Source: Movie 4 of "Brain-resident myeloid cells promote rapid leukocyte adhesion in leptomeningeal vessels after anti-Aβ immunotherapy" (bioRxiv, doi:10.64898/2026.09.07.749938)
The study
The authors use two-photon imaging through chronic cranial windows in APP/PS1 mice, a model of Alzheimer's amyloid pathology, to follow microglia, blood vessels and peripheral immune cells after anti-amyloid-β antibodies.

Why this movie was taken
It belongs to the vascular imaging of anaesthetised mice given the antibody aducanumab. The text links it to imaging 18 h after dosing, but the frames do not print the treatment or time point. Single panel. Red: 70 kDa dextran, injected intravenously to label blood plasma. White: labelled "Dura"; how this signal is produced is not stated. The red colour is as displayed; the methods describe the 70 kDa dextran as fluorescein-labelled. Representative time series were taken in one imaging plane at 0.8 s per frame; the printed clock runs from 0 to 81 s. Scale bar 20 µm.

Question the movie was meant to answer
What can be seen inside the dextran-labelled vessels at this stage after antibody dosing, and does it change position over the recording?

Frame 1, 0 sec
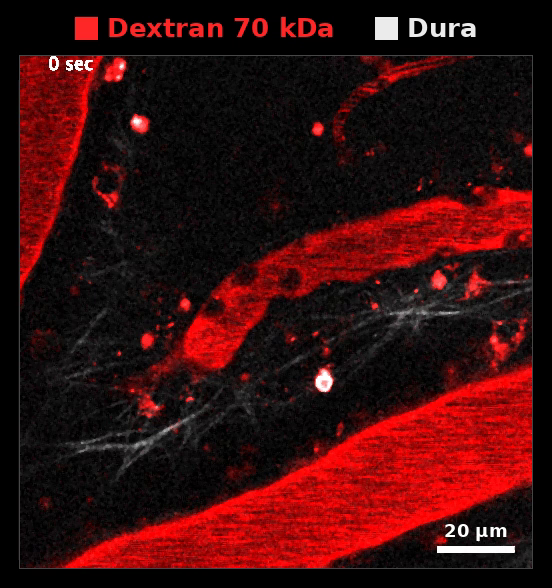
The vessels here are part of the blood supply at the brain surface, beside the fibrous dura, whose fibres are probably collagen. Plasma carries the 70 kDa dextran, which an intact endothelium largely retains, while blood cells exclude it and appear as dark gaps. Red cells normally pass too fast to be resolved at 0.8 s per frame, and the fine dark streaks in the large vessels fit such flow. White cells can slow down when selectins and integrins bind ligands on activated endothelium, typically in venules. Aducanumab binds amyloid-β, including deposits in vessel walls, and its Fc region can engage immune cells, so the recording asks whether cells linger in these vessels.

At the start, the middle vessel, about 15 µm wide, is perfused but contains several rounded dark bodies roughly 5–6 µm across, clustered near where it leaves the imaging plane, with others along its wall farther along. Their sharp outlines suggest cells moving slowly or not at all, probably leukocytes, although no marker identifies them and one frame cannot establish arrest. Outside the vessels, dextran fills discrete cell-like bodies, some with a dark centre, probably macrophages that took up tracer. The interstitium is otherwise mostly dark, so there is no sign of widespread leakage.

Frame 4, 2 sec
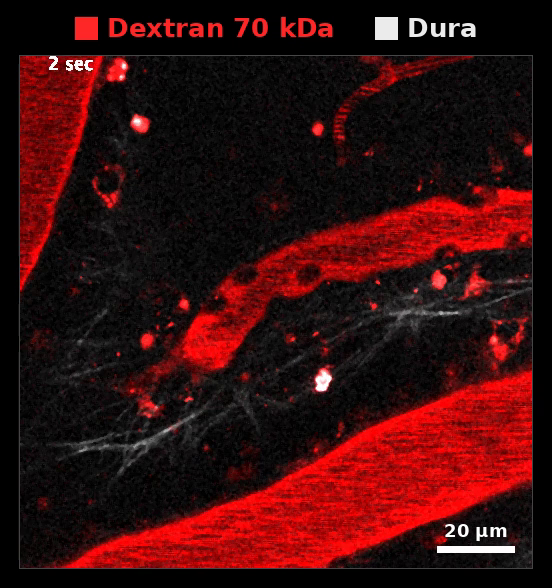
One blood cell is crawling or rolling along the middle vessel while its neighbours hold their places, which fits different degrees of adhesion to the same endothelium. The dark body near the lower wall advances about 5–6 µm, roughly its own diameter, away from the end where the vessel leaves the plane. It moves in fairly even steps, averaging a little over 2 µm/s. Two bodies behind it, on the opposite wall, barely move, so the displacement is not tissue drift.

Plasma still surrounds these cells, and streaks in the vessel suggest that blood is flowing past them. Freely carried cells in vessels this size typically travel at hundreds of µm/s or more, so the slow cell is probably a leukocyte rolling on short-lived selectin bonds, with its neighbours perhaps held by integrins. Neither the rotation nor the molecules are visible. Bodies farther along the wall look better outlined but hardly shift, so focus could explain that. The tracer-filled cells outside show no clear change.

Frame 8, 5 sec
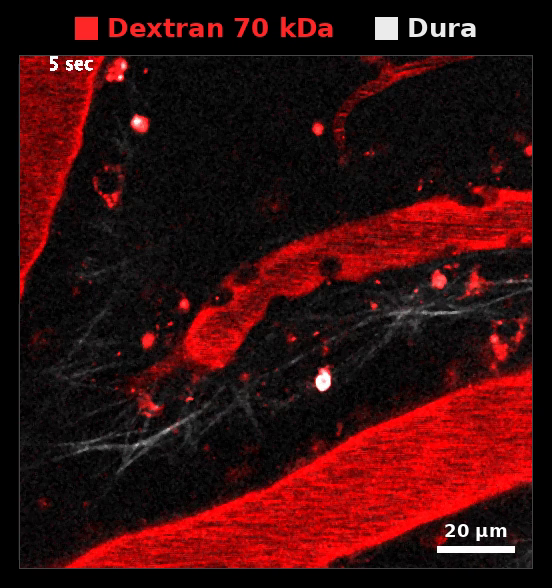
The leading cell is still travelling along the middle vessel's lower wall, and its pace now favours rolling over the crawling I also allowed earlier. It advances another 6 µm in the same direction, about 1.9 µm/s, so it has not clearly slowed. In other vessels, leukocytes crawl at only about 10 µm per minute, while slow rolling at a few µm/s is typical of inflamed venules, about 5–7 µm/s after LPS in one study (PMC3919751). There E-selectin and partly activated β2 integrins brake the cell (PMC8417109). Those molecules are a guess here, and drag from the flowing plasma would drive the motion.

The two cells on the opposite wall behave differently. The front one holds its place. The rear one moves about 2.5 µm forward, roughly 0.8 µm/s, edging past a small tracer-bright speck on the wall that does not move, so it is travelling and is not firmly arrested. The narrow capillary stays banded, as expected when red cells pass in single file during scanning, so flow continues nearby. Dextran shows no visible new leakage into the tissue.

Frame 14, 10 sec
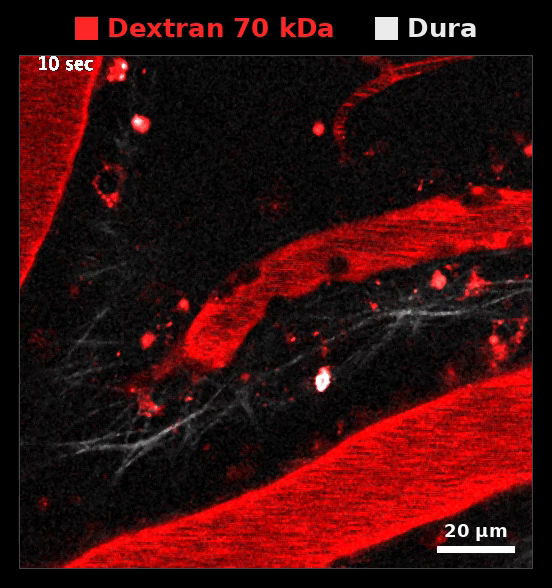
The leading cell is braking: it advances only about 2 µm in 5 s, roughly 0.4 µm/s compared with 1.9 µm/s before, still in the same direction, and most of that comes in the first 2 s. Landmarks outside the vessel move far less, so this is the cell's own motion. Streaks in the vessel and changing bands in the capillary suggest blood still flows, which makes stronger adhesion a likelier cause than a general loss of flow, although local flow speed is unmeasured. In other vessels, chemokine signals switch rolling leukocytes to firmer integrin binding. That may be starting here, but rolling is also jerky, so this could be a pause. Plasma separates the cell from the lower wall in this plane, so it probably grips the endothelium above or below focus.

Of the two cells behind, the front one stays in place, supporting adhesion. The rear one slides about 2 µm farther along the wall, past the fixed tracer-bright speck, and then fades by about 10 s. It probably left the focal plane while still moving, so I would not count it as adherent. Dextran again shows no new leak.

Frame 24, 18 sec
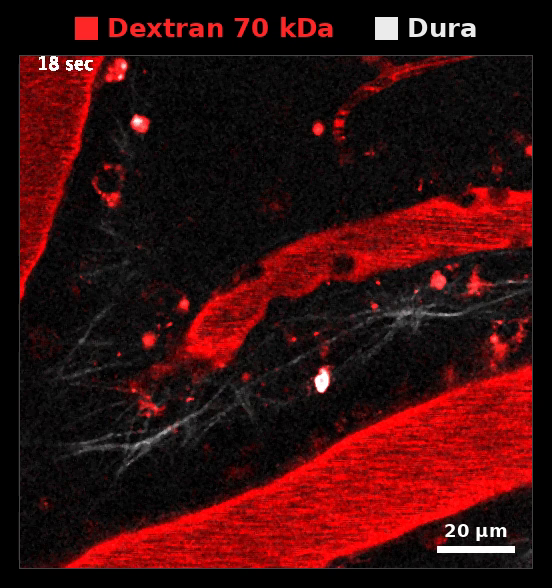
The leading cell has slowed to a creep, so its braking now looks more like a shift to stronger adhesion than the brief pause I allowed earlier. It gains about 1.5 µm in 8 s, roughly 0.2 µm/s, while tracer-filled cells outside the vessel barely move. Leukocytes in other venules crawl at about this speed on integrins such as LFA-1 and Mac-1, so rolling may be giving way to crawling, but cell type and molecules remain unseen. The front cell on the opposite wall keeps the same pace, also gaining about 1.5 µm, which fits crawling better than a focus change.

Farther downstream on that wall, two touching bodies separate. One holds its place, while the other edges about 2 µm downstream and opens a plasma gap between them, so they are unequally attached.

Meanwhile, another body runs along the lower wall between 14 and 17 s, covering about 7.5 µm in each 0.8 s sample. At roughly 9–10 µm/s it is probably a faster roller on briefer bonds. Streaks and changing capillary bands show that blood still flows nearby, making adhesion likelier than stasis. Dextran shows no new leakage.

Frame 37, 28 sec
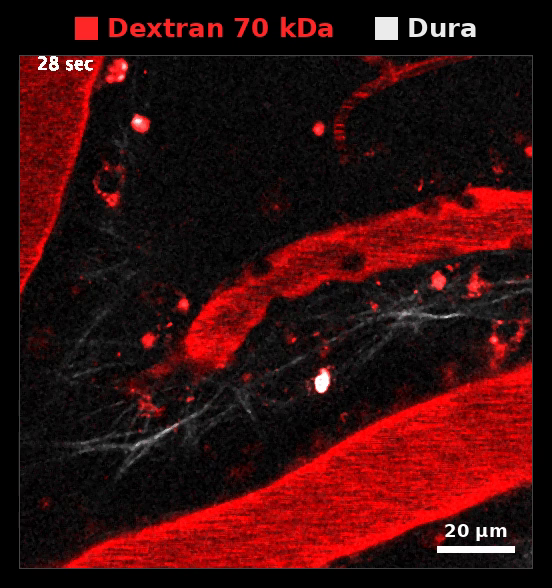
Leukocyte traffic in the middle vessel now looks like a mix of speeds on one endothelium. The leading cell has not arrested: it creeps about 2.5 µm downstream in 10 s, roughly 0.2 µm/s, and the front cell on the opposite wall creeps about 2 µm, while tracer-filled cells outside stay put.

Of the two downstream bodies on that wall, one stays fixed and the other lets go. It moves at about 0.6 µm/s until 24 s, speeds up to 2–3 µm/s, and leaves the imaged stretch by 26 s, as expected if its bonds failed and flow carried it off.

Two faster bodies follow. An elongated one, about 10 µm long and sometimes two-lobed, drifts at about 4 µm/s from 24 to 28 s. Its wall-side end first leads and then lags, so it may be a cell pair turning in the sheared flow, although scanning could distort it. A second moves along the wall at 27–29 s, slowing from about 10 to 5 µm/s as it nears the fixed body, so it is probably a roller. The capillary's bands are finer again, consistent with continuing red-cell flow, and dextran shows no new leak.

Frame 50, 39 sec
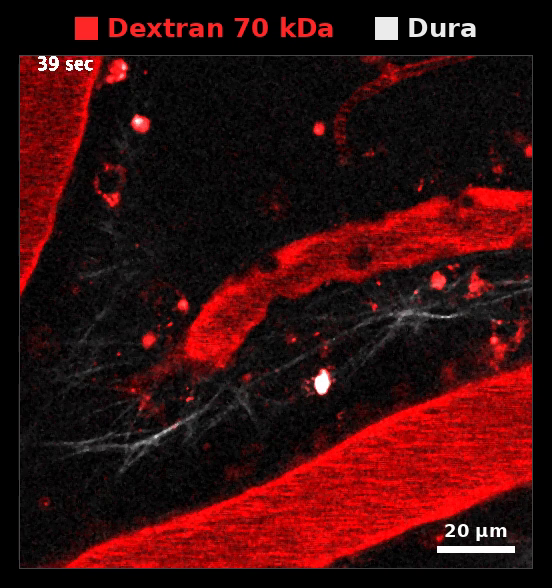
The endothelium supports creeping and rolling at once, and it brakes a newly caught cell within view. At 34 s a dark body appears beside the leading cell. It moves nearly 10 µm in the next 0.8 s, about 12 µm/s, then slows to 3–4 µm/s by 37 s and about 1–3 µm/s by 39 s, as it approaches the body that stays fixed on the opposite wall downstream. Its gradual slowing fits rolling on growing numbers of bonds, though it also fades as it goes, so it may be leaving the focal plane toward endothelium above or below. An earlier roller made a similar approach, jumping about 5 µm at 30 s before disappearing near the same fixed body.

The leading cell keeps creeping, about 2 µm in 10 s (0.2 µm/s), while tracer-filled cells outside hold still. This sustained slow phase favours longer-lived, probably integrin-based bonds over a pause. The creeping cell on the opposite wall also gains nearly 2 µm, so at least two cells share this pace. Plasma streaks indicate continuing flow, and dextran shows no new leak, so traffic is intravascular, without visible exit.

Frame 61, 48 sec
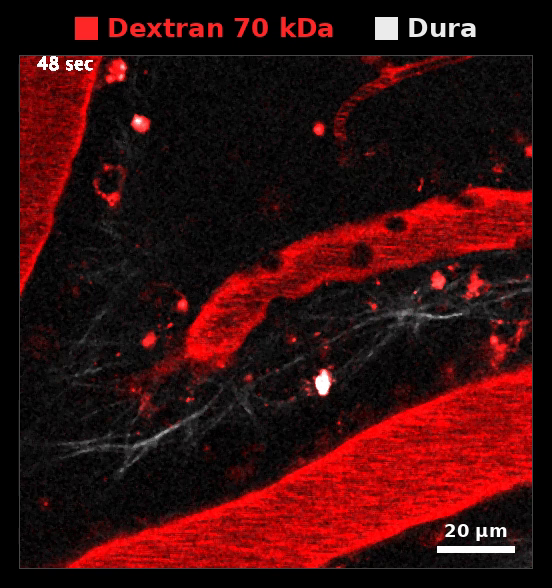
A cell now crosses almost the whole visible vessel while the slow cells hardly move, so the endothelium is treating neighbours very differently. The crossing cell appears near where the vessel leaves the plane at 44 s, then passes the creeping cell on the opposite wall and next the leading cell. By 48 s it has covered roughly 50 µm, in steps of about 6–10 µm per 0.8 s until 47 s and a longer one of about 16 µm at the end. That is about 8–13 µm/s and then near 20 µm/s, with a second dark body at 47 s making the last step less certain. It deforms between samples, and its followable pace suggests fast rolling on brief bonds.

The roller that slowed near the fixed downstream body lingers beside it within about 1 µm until 41 s, then is gone, so it detached or left focus.

The leading cell gains only about 0.5 µm in 9 s, under 0.1 µm/s compared with 0.2 µm/s before. Flow streaks persist, so it is probably held by bonds strong enough to resist drag. The creeping cell on the opposite wall still gains about 1.4 µm. Dextran shows no new leak and no cell visibly exits.

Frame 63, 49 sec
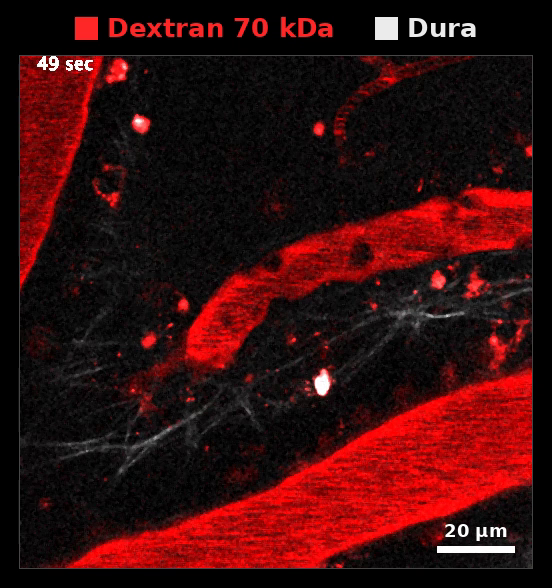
A fast cell is braking as it rolls past slower neighbours, so the same endothelium is slowing some cells while nearly holding others. The cell that crossed the vessel moves about 10 µm downstream in 0.8 s, roughly 12–13 µm/s, and then only about 5 µm in the next 0.8 s, near 6 µm/s. Other venules show selectin-mediated rolling at such speeds, and freely carried cells would usually have left the view between samples, so brief bonds are the probable brake, although the molecules are unseen.

The slowing happens as it reaches the fixed body on the opposite wall, where the earlier roller also slowed and lingered. The cell now looks smaller and loses its clear outline there, so it may be leaving the focal plane as well as slowing; nothing shows that it crossed the wall. A fainter dark patch farther from the wall may be another cell.

The leading cell and the creeping cell on the opposite wall do not measurably move, but 1.6 s is too short to show either creep or arrest. The capillary stays banded, and dextran shows no new leak.

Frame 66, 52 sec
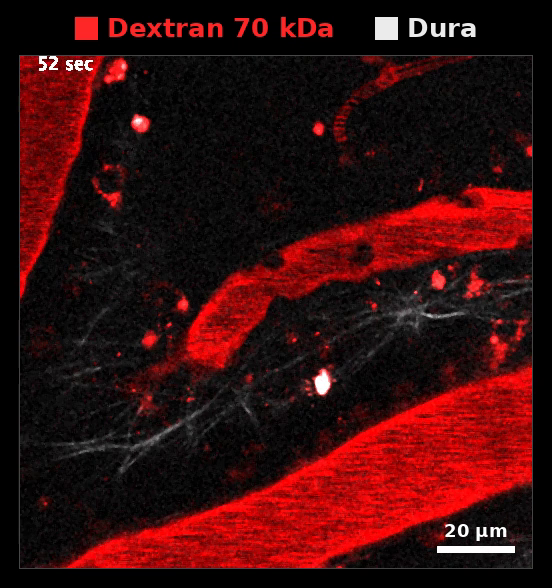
The fast roller now stalls, so the endothelium near the fixed body on the opposite wall has braked two rollers in turn. A faint dark body stays beside the fixed one from 50 to 51 s, moving less than 1 µm, and is gone by 52 s. The earlier roller likewise lingered there for about 2 s at 39–41 s and vanished. Repeated short stops at one site could come from a sticky patch of endothelium, from contact with the held cell, or from slower flow in its lee. Both cells fade as they stop, so some of this may be cells moving out of focus, and neither shows whether it detached or stayed just out of plane.

The leading cell shifts by about 0.3 µm in 2.4 s, within the small movements of the vessel outline. Its edge becomes less complete by 52 s, which slight focus change can explain without spreading or wall crossing. The creeping cell on the opposite wall sits deeper in the vessel margin, but the plasma outline beside it changes too, so I would not call this early transmigration. The capillary remains banded, streaks persist in the larger vessels, and dextran shows no new leak.

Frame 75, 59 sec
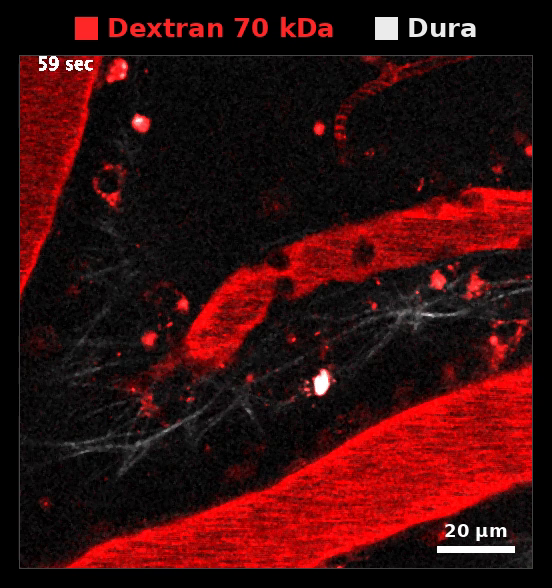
A new cell, probably a leukocyte, rolls into view along the lower wall of the middle vessel, so the endothelium is still slowing arrivals while older ones creep. It is visible by 53 s near where the vessel leaves the plane, and by 59 s has travelled about 17 µm in the leading cell's original direction. Its motion is uneven: about 3 µm/s at first, roughly 1.3 µm/s from 54 to 58 s, then nearly 5 µm/s. Such lurching fits rolling, where bonds at the rear break at irregular intervals, though the bonds are unseen.

It now sits opposite the creeping cell on the other wall, leaving a plasma gap of only about 2 µm in this plane. The two cells probably add local resistance, but plasma still fills the vessel on both sides and streaks persist, so this is not a plug.

The leading cell shifts by only about 0.3 µm in these 7 s, but it is 1.7 µm ahead of its place at 39 s, so it is creeping at under 0.1 µm/s and is not fully arrested. The cell on the opposite wall gains about 1.5 µm, continuing its steady creep. The capillary's bands keep changing, and dextran shows no new leak.

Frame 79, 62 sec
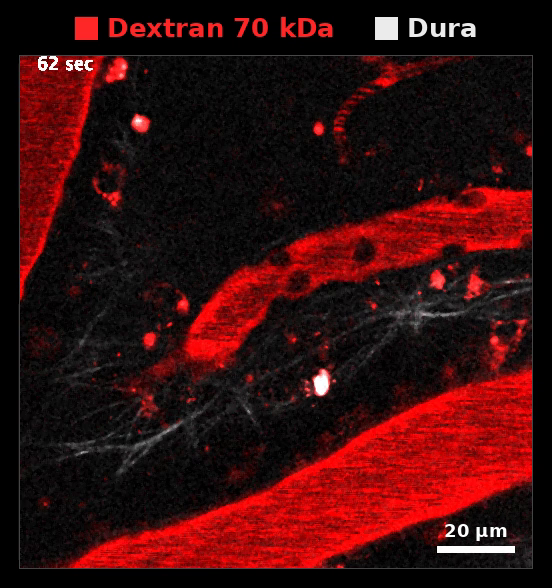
The endothelium is still braking the new roller, now past the creeping cell on the opposite wall. The roller moves only about 4 µm downstream in 3 s, roughly 1.3 µm/s compared with nearly 5 µm/s just before. Rolling is jerky, so this does not yet show firm adhesion. The plasma gap between the two cells widens, so their close pairing came from one cell passing the other. A thin plasma rim also appears on the roller's wall side, suggesting that it grips endothelium out of this plane.

Farther downstream, another dark body appears along the lower wall at 61–62 s and moves about 3–4 µm in the next 0.8 s. If this is one cell, it travels at about 4–5 µm/s, probably rolling. On the opposite wall, a body just short of the fixed one shifts by about 1 µm between 59 and 60 s and is gone by 61 s, probably another passing cell that was held only briefly.

The leading cell and the creeping cell each gain about 0.3–0.5 µm, as expected at their recent slow pace, so this short interval neither supports nor weakens creeping. Streaks and capillary bands indicate continuing flow, and dextran shows no new leak.

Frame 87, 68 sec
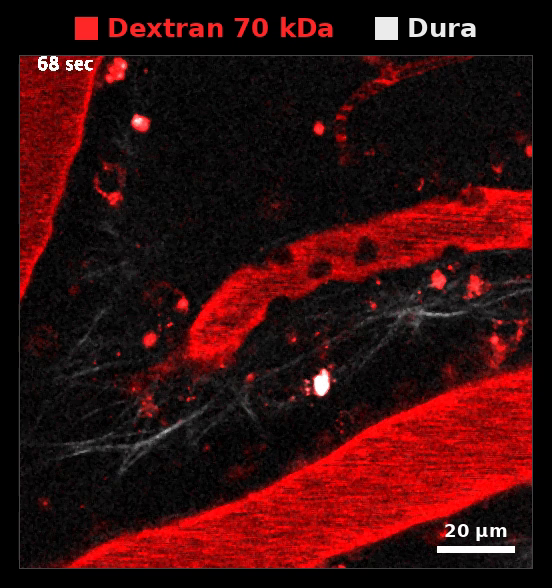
One roller has been caught while another keeps moving, so this endothelium can hold a cell firmly. The body that was moving along the lower wall downstream at 62 s has stopped, and stays within about 0.3 µm for the next 6 s, pressed against the wall. If it is the same cell, it went from about 4–5 µm/s to arrest in under a second, as expected when integrins engage quickly, though they are unseen.

The new roller farther upstream is slowed without being captured. It pauses around 62–63 s, then advances fairly evenly and gains about 6 µm in 6 s, averaging 1 µm/s compared with nearly 5 µm/s just before 59 s. It now has plasma on its lower-wall side, so it probably grips endothelium above or below focus.

The leading cell, about 13 µm ahead, gains only about 0.5 µm, and the creeping cell on the opposite wall about the same, both at under 0.1 µm/s. Capillary bands alternate between fine and coarse, so red cells still pass. Beside the large vessel, a ring of dextran puncta sharpens, probably a tracer-laden cell entering focus rather than leakage.

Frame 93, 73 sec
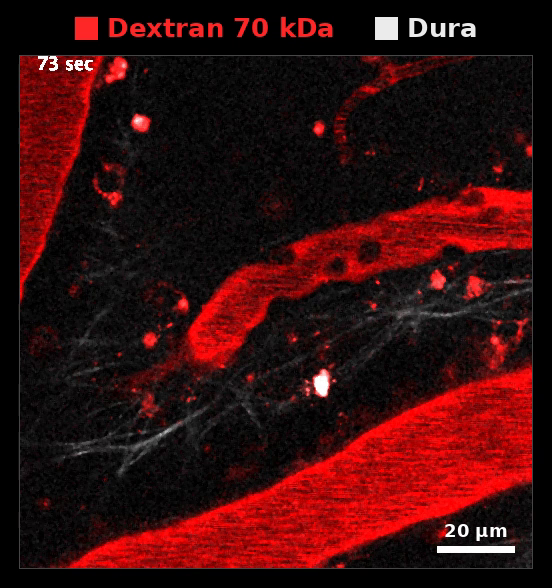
The endothelium is now almost holding the new roller, which seems to be repeating the leading cell's slowdown. It gains nearly 5 µm in 5 s, roughly 1 µm/s overall, but most of that comes by 71 s and it then barely advances. Longer-lived, perhaps integrin-based bonds could be forming, although its earlier pauses ended in renewed steps, so arrest is unproven. Its gap to the leading cell, measured between centres, shrinks from about 13 to 9 µm. The leading cell gains about 0.6 µm in these 5 s. That alone is close to jitter, but it is now nearly 3 µm beyond its place at 39 s, so it is still creeping at about 0.08 µm/s.

The body caught on the lower wall downstream stays fixed, now for about 11 s, and is more firmly held than the creeping cells. Farther along, a small sharp body appears near the opposite wall at 72–73 s, with a fainter one about 12 µm ahead 0.8 s later. If these are one cell, it moves near 15 µm/s, like the earlier fast roller, but two cells would look the same.

Changing capillary bands show red cells still passing, and dextran reveals no new leak.

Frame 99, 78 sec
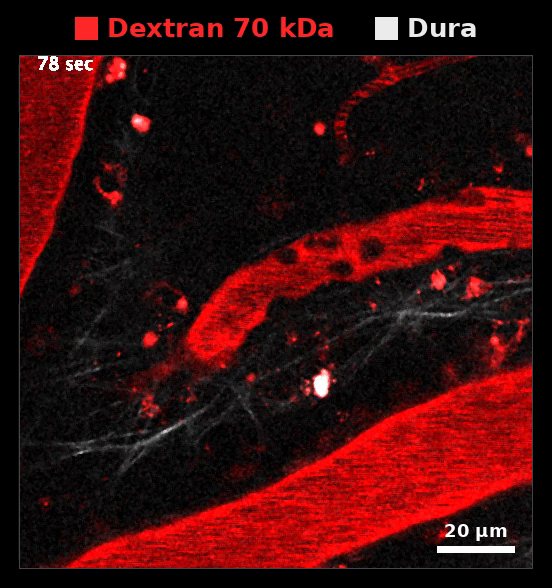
The endothelium has now braked the new roller almost to a stop, about 9 µm behind the creeping leading cell. The roller moves roughly 1–1.5 µm in 5 s, under 0.3 µm/s compared with 1 µm/s before, and the leading cell gains about 0.6 µm. Their spacing barely changes. Two cells slowing in sequence within the same stretch suggests locally adhesive endothelium, perhaps with integrins taking over from selectins, though 5 s is too short to call the second cell arrested.

More traffic reaches this stretch. A faint dark shape near the upstream end of the vessel at 77 s is followed by another about 10 µm on, just beside the creeping cell on the opposite wall, and by an elongated body about 13 µm farther on at 78 s, past that cell. If these are one cell, it is rolling past at about 12–17 µm/s, which fits the images better than a cell rising into focus. Shear, scan-time motion or two touching cells could produce its length.

The body caught on the lower wall downstream remains fixed. Changing capillary bands show red cells still passing, and dextran reveals no new leak.

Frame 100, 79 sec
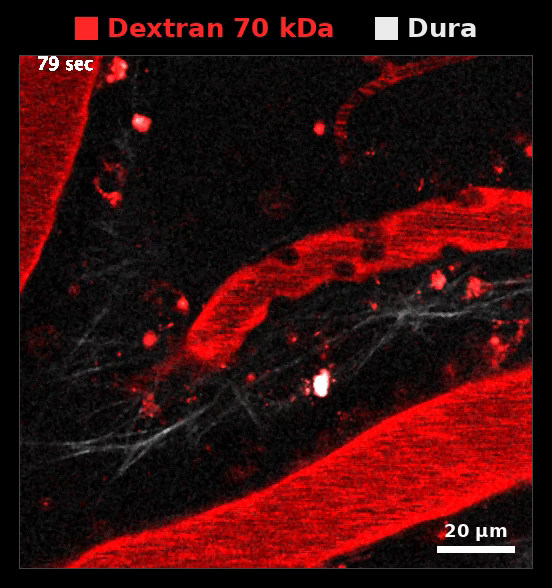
The endothelium lets another cell slip past its slow neighbours, so adhesion in this stretch still differs from cell to cell. The elongated dark body just ahead of the creeping cell on the opposite wall is gone, and a fainter body now sits between the leading cell and that wall, about 12–13 µm downstream. If these are one cell, it moved near 15 µm/s for one 0.8 s interval, continuing the steps it made on its way in. That favours a transient passer over a newly adherent cell, and its loss of length suggests that shear, scan-time motion or a second, unseen cell shaped the earlier outline. An unrelated cell entering focus remains possible.

The new arrival and the leading cell nearly touch and probably narrow the flow path locally, but plasma continues along the lower side, so they do not plug the vessel. The slowed roller shifts by about 1 µm at most and the leading cell by less, close to jitter over so short a time, so neither has clearly been dislodged. The body on the lower wall downstream stays fixed. Dextran shows no new leak.

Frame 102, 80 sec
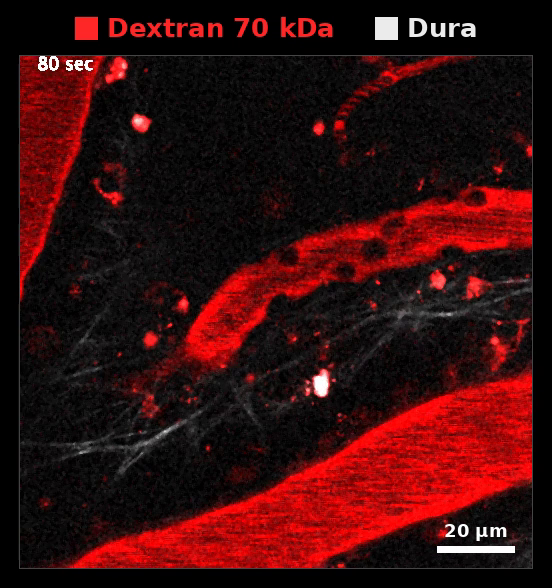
The endothelium is braking the passing cell without stopping it. The faint body that nearly touched the leading cell at 79 s now clears it along the opposite wall, moving about 3 µm and then about 5 µm in successive 0.8 s steps, roughly 5 µm/s. These short steps make it easier to follow than the earlier 15 µm/s jump, and support rolling, probably of a leukocyte on brief selectin bonds. If the jump was the same cell, contact with the wall or its neighbour may have slowed it. Its darker, sharper outline now probably means it is more fully in focus.

Plasma reopens between the two cells, so their pairing was a passing encounter rather than attachment or a plug. The slowed roller and the creeping cell on the opposite wall shift by about 0.5 µm or less, within jitter. The leading cell shifts a little more, but the passer beside it blurs its outline; overall it is about 4 µm beyond its place at 39 s, a creep near 0.1 µm/s. The body on the lower wall downstream has not moved for about 18 s, making it the clearest recent arrest. Fine capillary bands fit continuing red-cell flow, and dextran shows no new leak and no cell visibly exits.

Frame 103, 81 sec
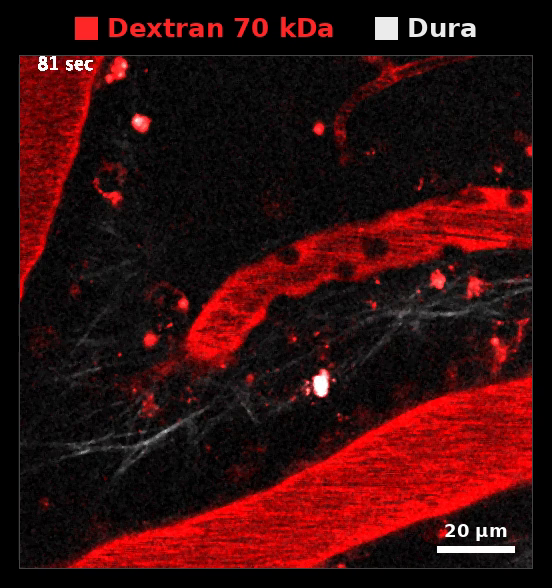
The endothelium ends the recording holding some cells while letting others go. The passing cell is no longer beside the leading cell after 0.8 s, so its braking was temporary or it left focus. Farther downstream, a sharp dark body now sits about 10 µm beyond one seen on the opposite wall at 80–81 s, where a fainter shadow remains. If it is that body, it moved near 13 µm/s, matching earlier fast rollers. The passing cell would have had to cover about 23 µm to be the shadow, or 31 µm to be the sharp body, so identities stay open.

The slowed roller, the creeping cell on the opposite wall and the body caught on the lower wall stay within jitter. The leading cell lies about 4–5 µm beyond its place at 39 s, so it has crept at about 0.1 µm/s rather than stopping, while the body on the lower wall has been arrested for about 19 s. The capillary's bands fade, probably a plasma-rich stretch or altered red-cell spacing, while streaks persist in the larger vessels. Dextran shows no new leak or cell exit. Together this fits leukocytes rolling, creeping and adhering inside a perfused vessel, but their identity and any antibody effect need markers and untreated controls.

